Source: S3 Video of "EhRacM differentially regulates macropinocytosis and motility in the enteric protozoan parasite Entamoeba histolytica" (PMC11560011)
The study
The authors silence or overexpress Rho/Rac genes in trophozoites of this parasitic amoeba and test what the proteins do in macropinocytosis (bulk uptake of fluid into large vesicles called macropinosomes) and in cell migration.

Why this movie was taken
To follow EhRacM in living cells as they take up fluid. Live trophozoites (HM-1:IMSS cl6) transformed to express GFP-EhRacM (green) lie under a coverslip in medium containing RITC-dextran (red), which labels the outside fluid and any fluid taken in. Spinning-disk confocal, 60x oil objective. Part A shows red and green together; part B shows GFP-EhRacM alone. They appear to play one after the other and seem to cover the same sequence. The white arrowhead marks the macropinocytosis event to follow. The small printed clock appears to run from about 21 to 91 s, roughly 1 s per frame. Scale bar 15 µm.

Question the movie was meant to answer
Where is GFP-EhRacM while a cell takes up dextran, and does its distribution change over time at the marked event?

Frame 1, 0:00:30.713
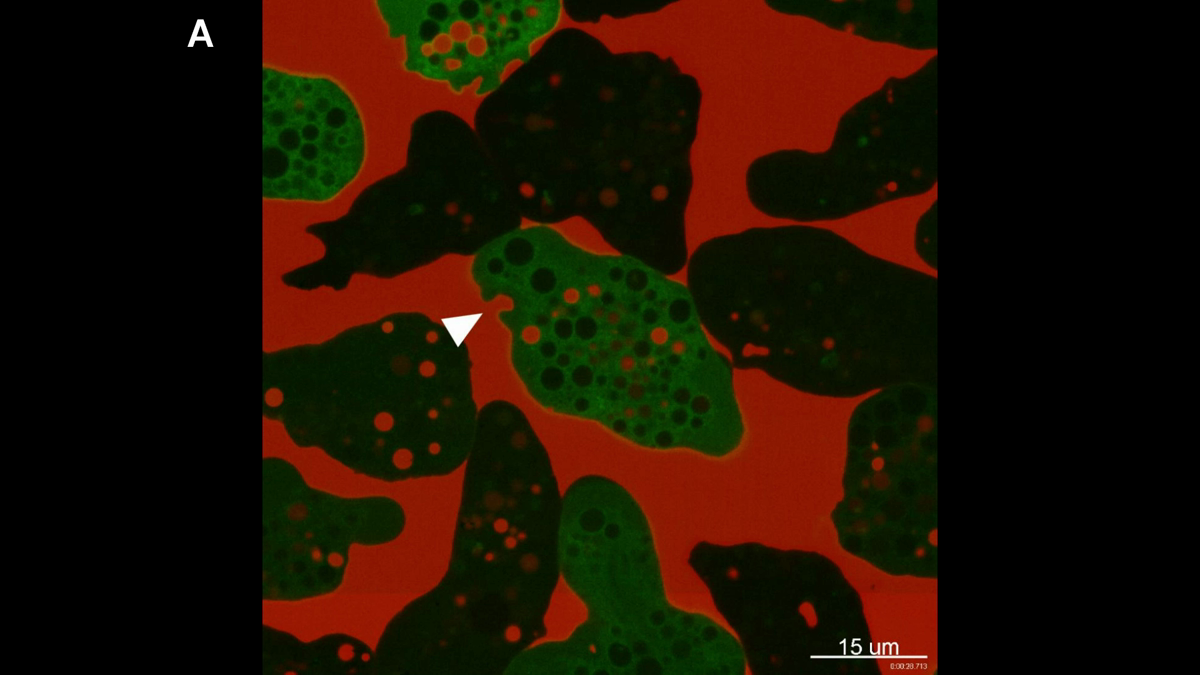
These are *Entamoeba histolytica* trophozoites, amoebae that feed partly by macropinocytosis: actin-driven folds of the surface enclose medium, fuse, and pinch off a large fluid-filled vesicle. In other cells, Rho-family GTPases help time this process, switching between a GTP-bound form that acts on membranes and a GDP-bound form that can be held in the cytosol. The experiment asks where EhRacM sits as a cup forms, closes and matures.

The population is already feeding. Most cells hold dextran-filled vesicles, and the dimmer ones may be older, diluted or partly out of focus. The many dextran-free vacuoles were probably formed before the tracer was added or belong to other compartments. GFP-EhRacM level varies widely between cells, so only the strong expressers can report its location well.

In the marked cell, two lips of cytoplasm flank a pocket of medium that still appears open to the outside, consistent with a macropinocytic cup before closure. EhRacM is mostly diffuse through the cytosol, with no obvious enrichment on the cup, although bright dextran alongside could mask a weak signal. In the bright cell at the top, the dextran-filled vesicles have bright outlines, but the same outline follows the cell edge wherever it borders the medium. It is therefore probably blur of dextran over EhRacM-rich cytosol, and it does not show EhRacM on those vesicles.

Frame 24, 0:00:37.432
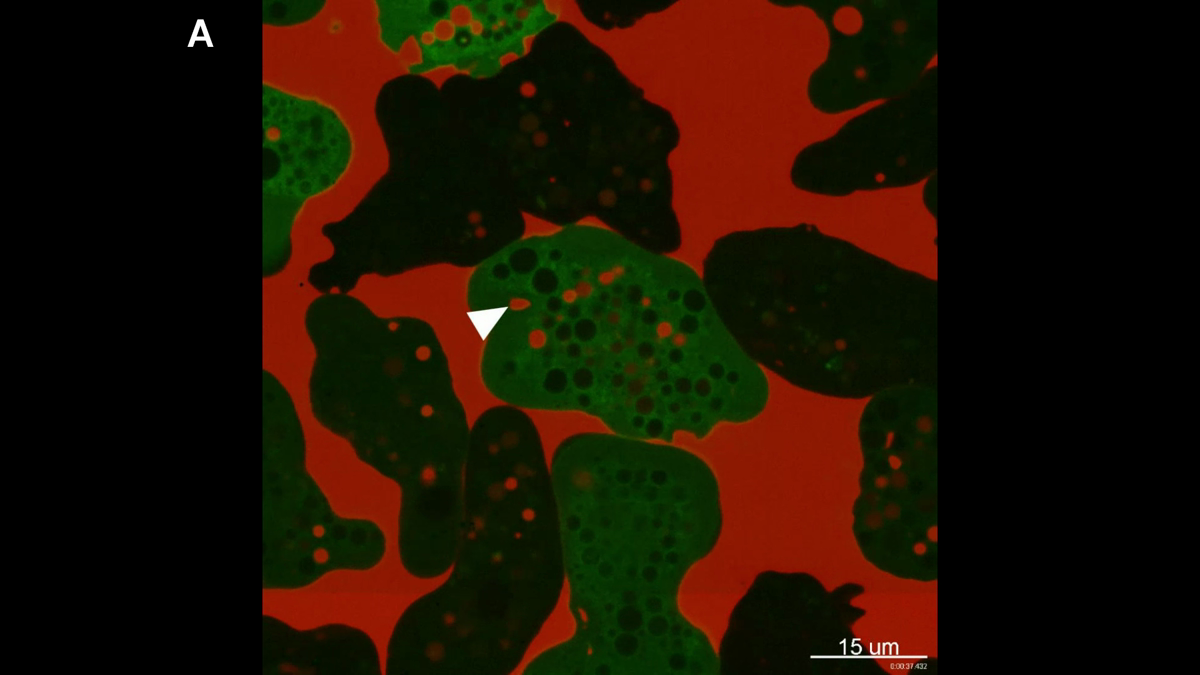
The marked cell closes its cup and takes the fluid inside. The lips draw together around the pocket, and about 3 to 4 s into this interval of roughly 9 s (near 32 s on the printed clock), cytoplasm separates the dextran from the medium. The vesicle then lies deeper, partly because the cell edge beside it bulges outward with vacuole-poor cytoplasm. The new macropinosome is elongated and looks smaller than the pocket did; membrane tension, fluid loss or a shift out of the optical plane could each explain this.

GFP-EhRacM shows no clear rim on the vesicle and stays largely cytosolic, so sealing in this cell does not require a visible, lasting accumulation; a brief or weak one could be missed. If EhRacM does act on this compartment, it probably arrives later in maturation.

Meanwhile the neighbour below pushes out a broad lobe whose front is largely vacuole-free, with vacuoles following behind. This resembles the pressure-driven, bleb-like advance known in *Entamoeba*.

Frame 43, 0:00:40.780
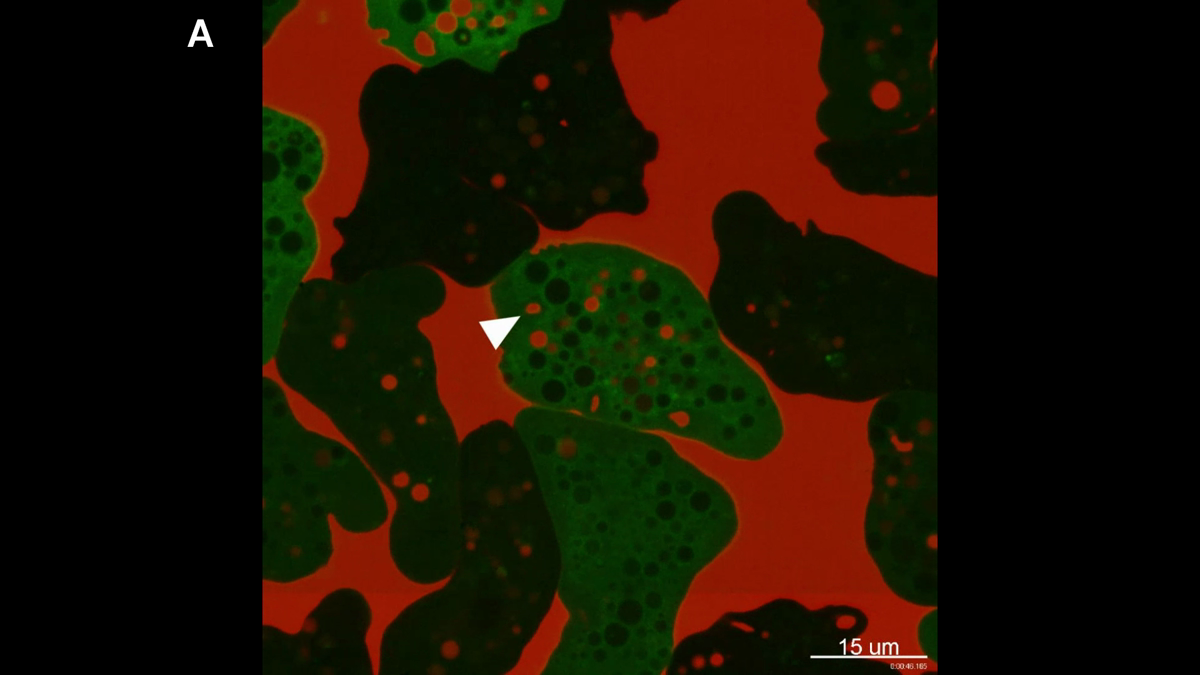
The marked cell keeps its new macropinosome and takes in more fluid elsewhere while shifting its body. Over about 9 s (the printed clock now reads about 46 s), the marked vesicle becomes shorter and rounder among dextran-free vacuoles. This fits relaxation of the membrane after closure, possibly with some fluid loss. It still holds bright dextran and has no convincing EhRacM rim, so any recruitment has yet to become detectable.

At the opposite, lower margin, folds around a notch of medium come together and seal at about 43 s, leaving an irregular dextran vesicle inside. The cell extends a smooth lobe beyond it, while the margin near the marked vesicle retreats and becomes scalloped. Uptake and shape change thus proceed together, probably drawing on the same actomyosin cortex, with no visible EhRacM hotspot at either end.

In the top cell, a former surface pocket now appears enclosed within the section. Its bright outline matches the one along the cell's border with the medium, so it is more likely dextran blur over bright cytosol than early EhRacM association.

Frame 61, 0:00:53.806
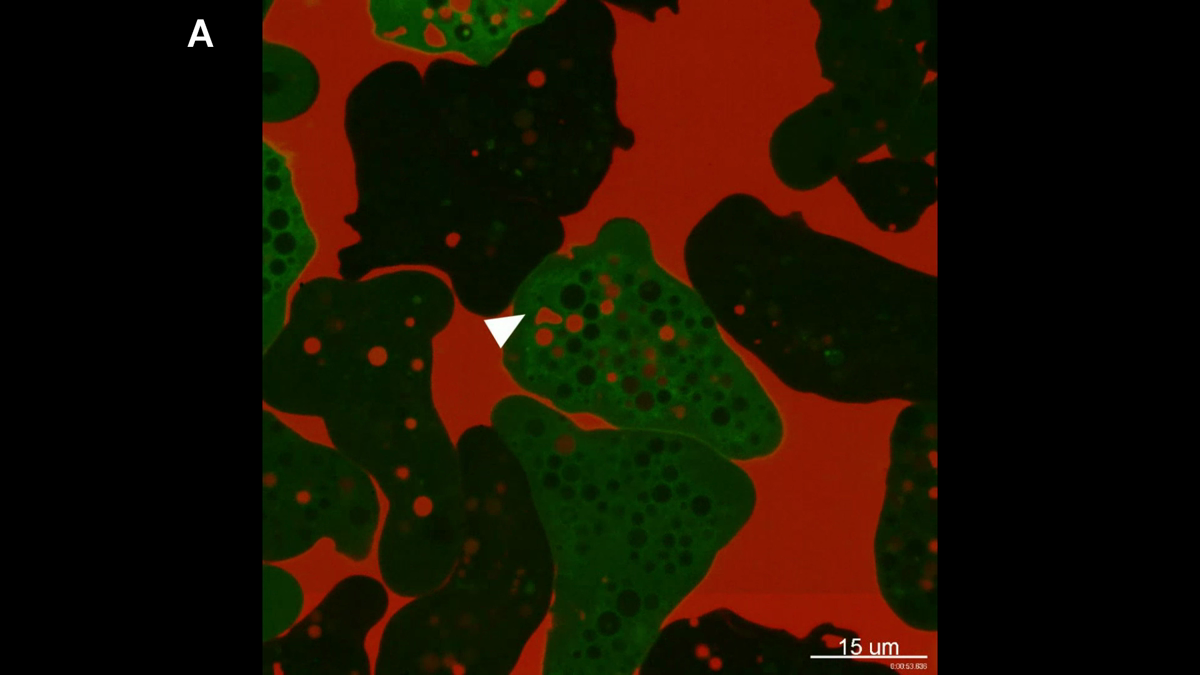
The marked macropinosome is still changing shape after closure. Over about 7.5 s by the printed clock, its cross-section gradually enlarges and becomes roughly triangular while the dextran stays bright. I see no clear fusion, and nearby dextran vesicles come close but remain distinct. The vesicle may be tilting or moving into the optical plane, or merging out of view, with crowded vacuoles and cytoplasmic flow deforming it. This weakens my earlier suggestion of rounding with fluid loss, since the smaller profile could have been only a partial section.

EhRacM remains mainly cytosolic, with no convincing rim on this vesicle despite its larger profile.

Late in the interval, the marked cell pushes a smooth lobe from its upper margin, filled with EhRacM-containing cytosol but almost no vacuoles. Its rapid emergence suggests pressure-driven blebbing, with the cytosol entering ahead of larger organelles. EhRacM forms no obvious hotspot there, so its presence in the lobe may simply reflect cytosolic flow.

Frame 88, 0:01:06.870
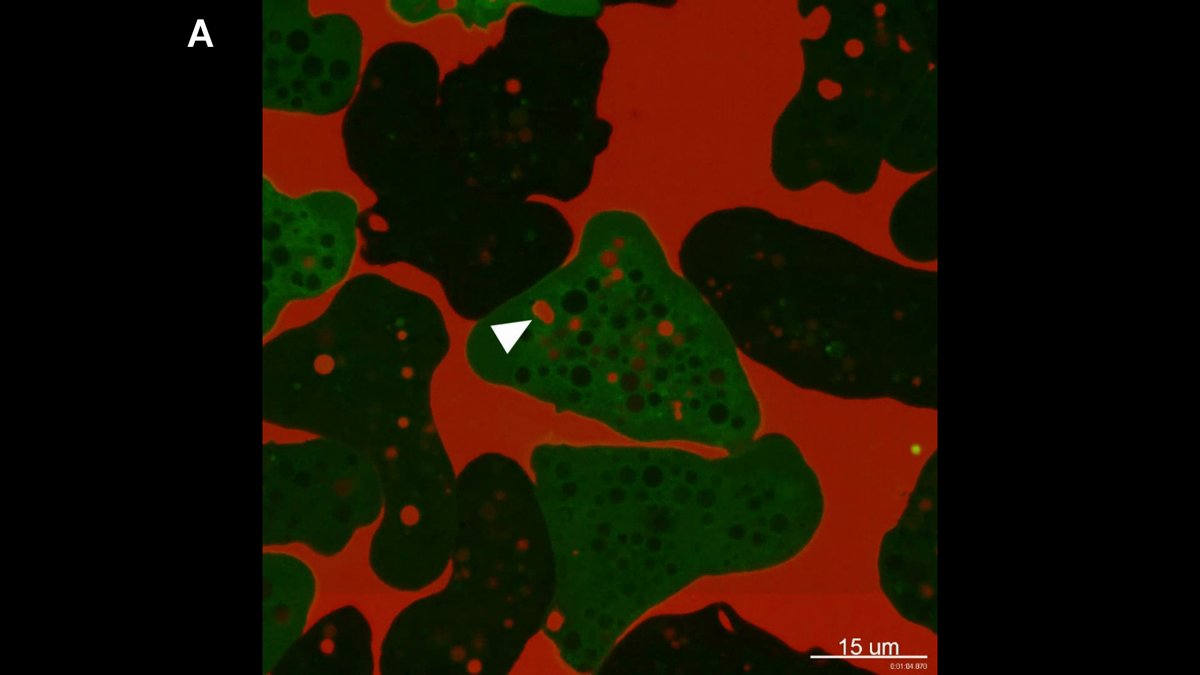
The marked macropinosome resolves from a triangle into a compact oval over about 11 s by the printed clock, consistent with membrane tension smoothing it or with rotation. It stays bright, with no sign of emptying. Its nearest dextran vesicle fades from sharp to blurred, which suggests it left the focal plane; I see no fusion. The marked vesicle's edge now looks slightly brighter, but the cell border with the medium carries the same fringe, so blurred dextran over cytosol explains it without EhRacM association. Most EhRacM is still cytosolic.

The marked cell widens its upper lobe, and dextran vesicles enter it, supporting cytosol first, organelles later. A second vacuole-poor lobe swells beside the marked vesicle. The neighbour below likewise drives a broad lobe sideways while its opposite corner retracts. EhRacM fills these lobes without a clear front.

In the nearly unlabelled cell above, folds appear to enclose a notch of medium, but GFP there is too weak to report EhRacM's role.

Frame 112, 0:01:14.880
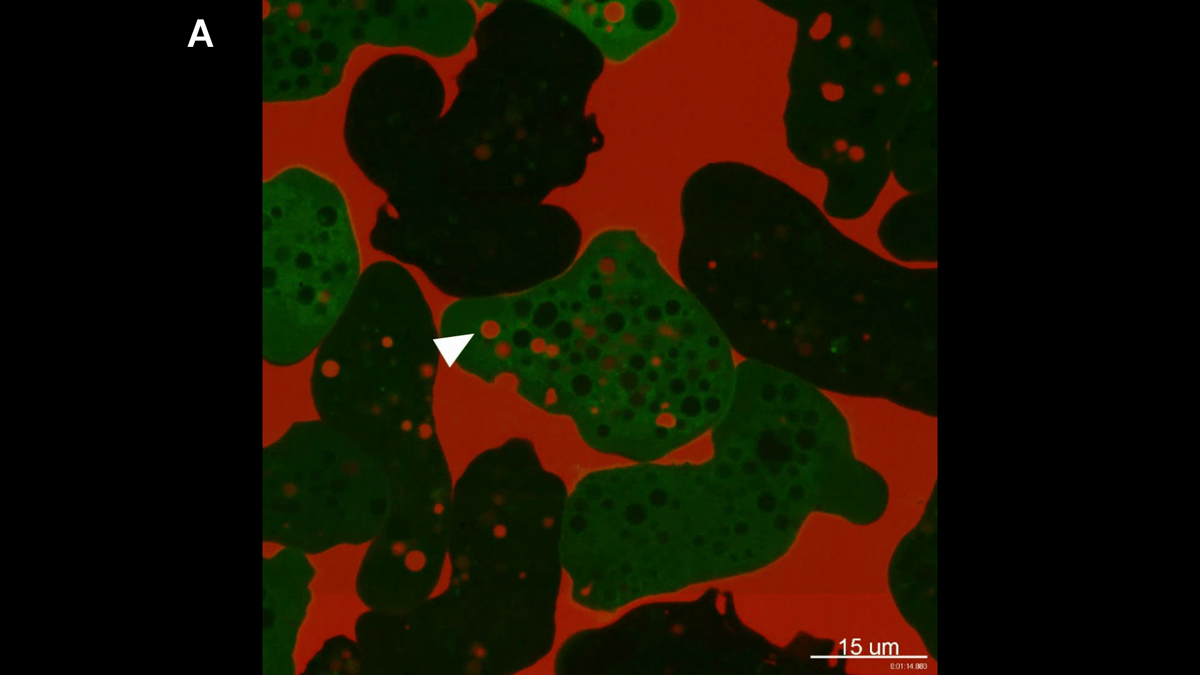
The marked macropinosome rounds up over about 10 s by the printed clock and moves with the cytoplasm into the lobe beside it, joined by other dextran vesicles. Between about 67 and 71 s its outline touches that of a neighbouring dextran vesicle, but the two come apart again, so they probably only pressed or overlapped and did not fuse. It stays bright, without emptying. From about 69 s its edge carries a thin, brighter rim, strengthening the case for EhRacM arriving after closure, though most EhRacM remains cytosolic and dextran overlap still confuses the signal.

At the opposite side of the marked cell, a narrow dextran compartment broadens into a vesicle. It may be relaxing, fusing or moving into focus. It shows no clear EhRacM enrichment beyond the fringe that dextran overlap gives.

The margin below the marked vesicle folds into several pockets, possibly new cups, with no obvious EhRacM hotspot. The neighbour below retracts its rear, moves vacuoles into its advancing lobe, then bulges a smaller, vacuole-poor lobe from that front, consistent with successive pressure-driven protrusions.

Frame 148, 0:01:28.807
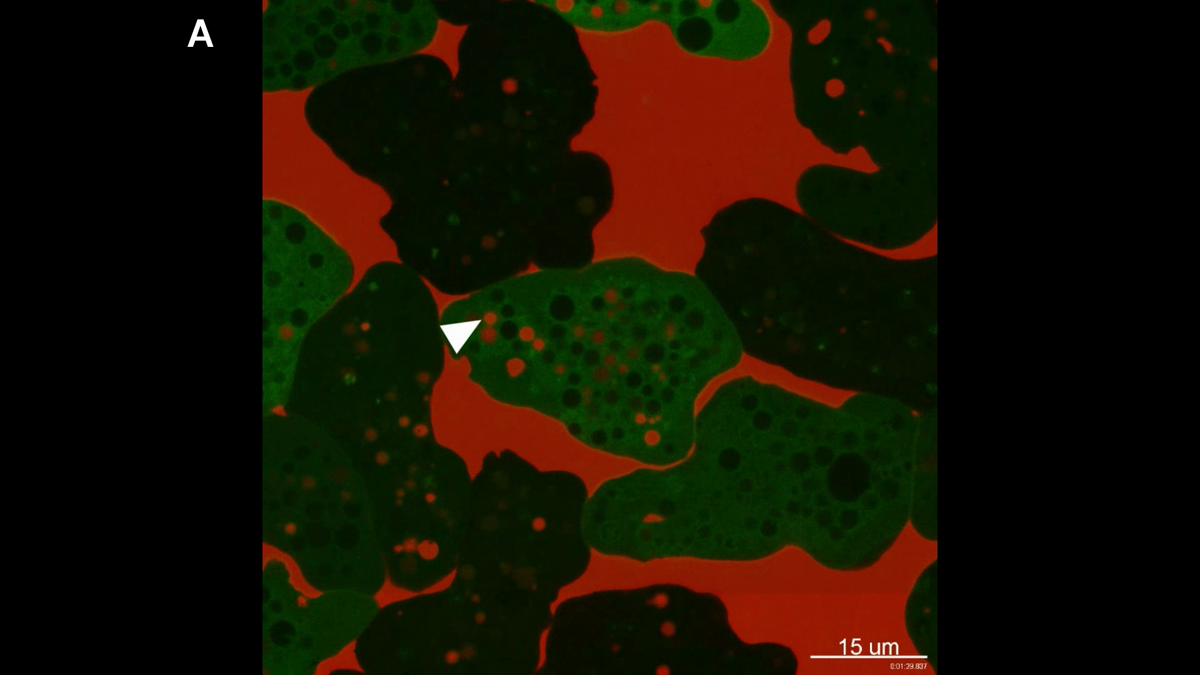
The marked macropinosome loses cross-section over about 15 s by the printed clock, mostly after about 82 s, and ends small and dimmer beside another dextran vesicle. It may be shrinking through fluid or membrane retrieval, or leaving the focal plane; I see no clear fusion. Its thin EhRacM rim lasts until about 81 s, while the section is still large, and is no longer convincing as the section shrinks, so the rim was either transient or lost with focus.

The marked cell closes a new cup: the open notch below the marked vesicle seals within a few seconds, leaving an irregular dextran vesicle inside while the margin smooths. This supports my reading of those pockets as cups, again without a lasting EhRacM hotspot. The dextran vesicle at the opposite side becomes smaller and rounder, still without a clear rim.

The marked cell's upper lobe retracts into a small pointed fold, then smooths. The neighbour below broadens its leading lobe and moves vacuoles into it, while a dextran compartment near its rear enlarges and stretches, perhaps deformed by retraction.

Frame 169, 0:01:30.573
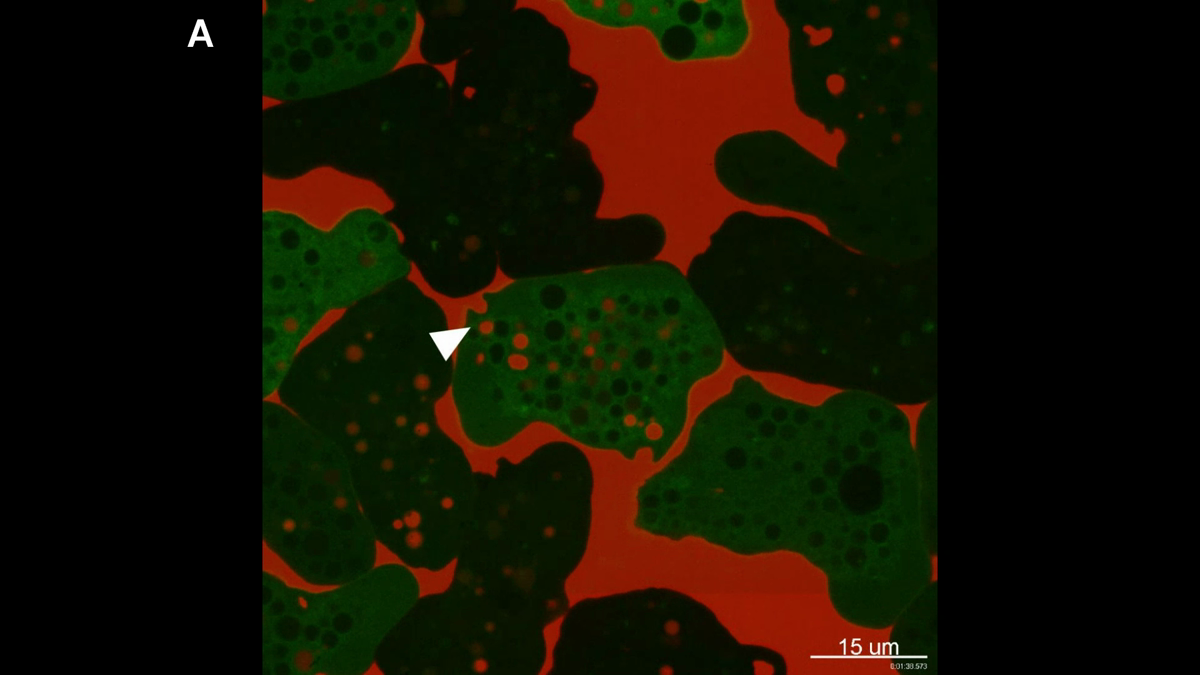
The marked macropinosome persists. Over about 9 s by the printed clock its section widens and brightens, regains a thin, brighter rim, then narrows again late on. This corrects my shrinkage reading: much of the earlier loss was probably movement through the focal plane. Because the rim returns with the larger section, its disappearance need not mean EhRacM left, and dextran overlap still limits that inference.

The marked cell closes another cup early, sealing a marginal notch into an elongated dextran vesicle that later looks smaller. A vacuole-poor lobe then swells beside it, filled with EhRacM-containing cytosol, while the upper corner retracts into folds around a still-open pocket. No lasting EhRacM hotspot accompanies closure or protrusion. The earlier irregular vesicle ends bilobed where a smaller one lay close by, so fusion is possible but unproven.

The lower neighbour withdraws its rear and bulges a new lobe at the opposite end; its rear dextran compartment almost disappears, by collapse or focal shift.

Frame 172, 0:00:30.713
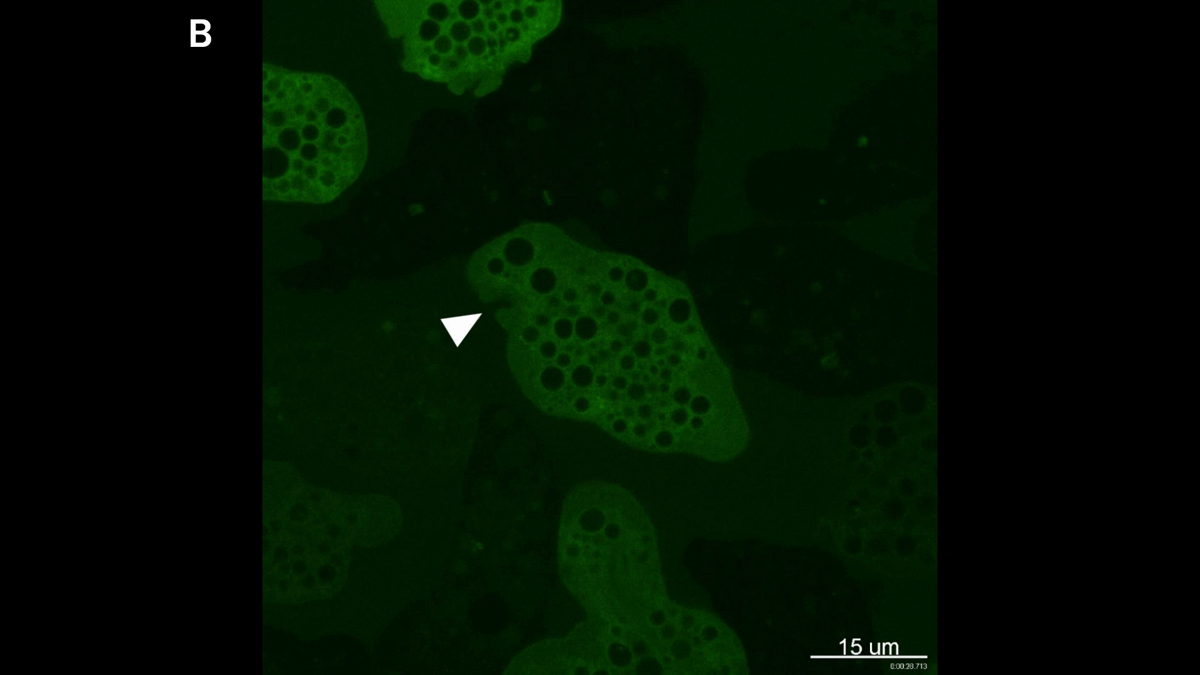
The cells have not moved on: the recording returns to the open-cup stage, about 29 s on the printed clock, now with GFP-EhRacM alone. The marked cell again holds a pocket of medium between two lips, before closure. Without the dextran overlay, EhRacM still shows no bright band along the cup. The lips look no brighter than the cell body, perhaps dimmer where they are thin. This strengthens the reading that most EhRacM is cytosolic at this stage, though a small membrane-bound, active pool could be hidden in that cytosol.

The large vacuoles exclude EhRacM, and most lack a distinct bright rim. In the top strong expresser, the vesicles that hold dextran are simply dark holes in bright cytosol, no more rimmed than its dextran-free vacuoles, so the outlines seen with dextran overlaid were overlap. A small vesicle there does look ring-like, which may hint at association with a particular compartment. The top cell's folded margin also carries EhRacM, but overlapping membrane and cytosol could produce that signal.

The medium is brighter here than the non-expressing cells, so some dextran probably bleeds into this channel, and dextran vesicles look paler inside than empty vacuoles for the same reason.

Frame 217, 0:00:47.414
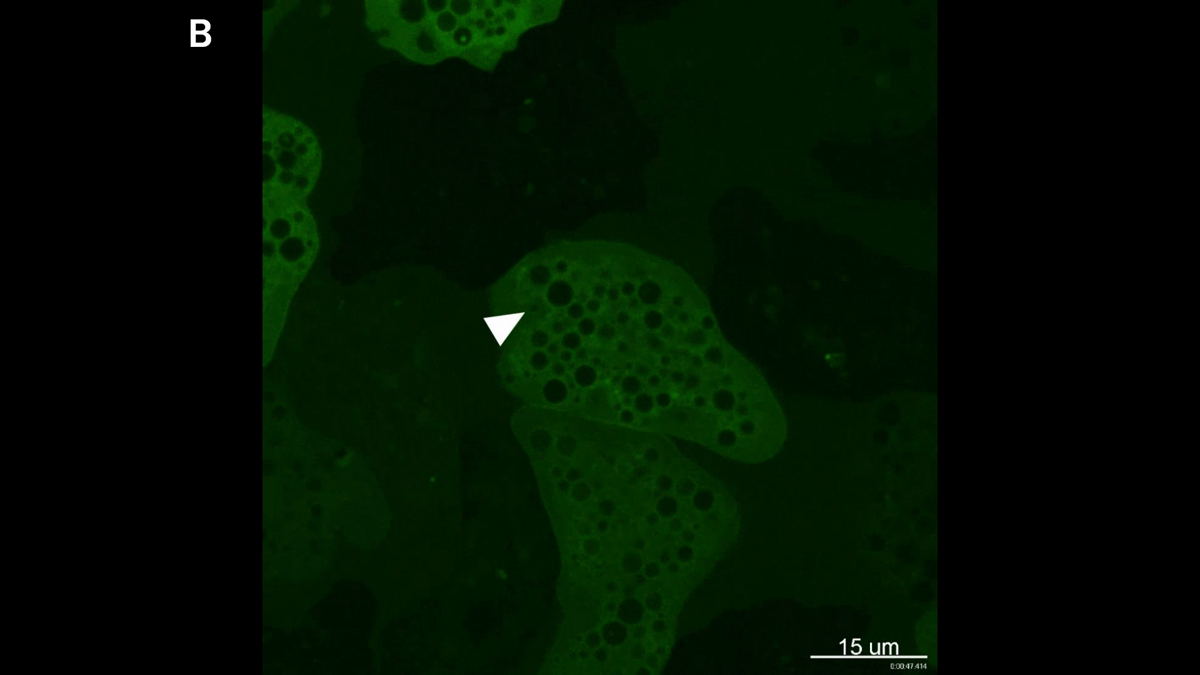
The marked cell seals its cup without EhRacM visibly gathering there. The pocket is still notched at about 31 s; by about 32 s cytoplasm closes over its mouth, leaving a small, elongated compartment that then narrows to a slit and is hard to distinguish by 47 s. With dextran hidden, neither the joining lips nor the new vesicle shows a bright EhRacM band, and the vesicle's edge is slightly dimmer than the cytosol around it. This supports closure amid a mostly cytosolic pool, though a brief or dim active fraction could be missed. The vesicle's poor contrast probably reflects dextran bleed-through and a thin section, so it need not have emptied. The later rim remains untested.

The left-hand strong expresser pushes out a lobe from about 37 s. EhRacM-rich cytosol enters first and vacuoles follow within seconds, leaving a waist behind them, as expected for pressure-driven flow. The lower neighbour widens its lobe, fills it with vacuoles and presses its front against the marked cell, without an EhRacM band at the contact. A few of its paler vesicles have faint rims, hinting at selective association.

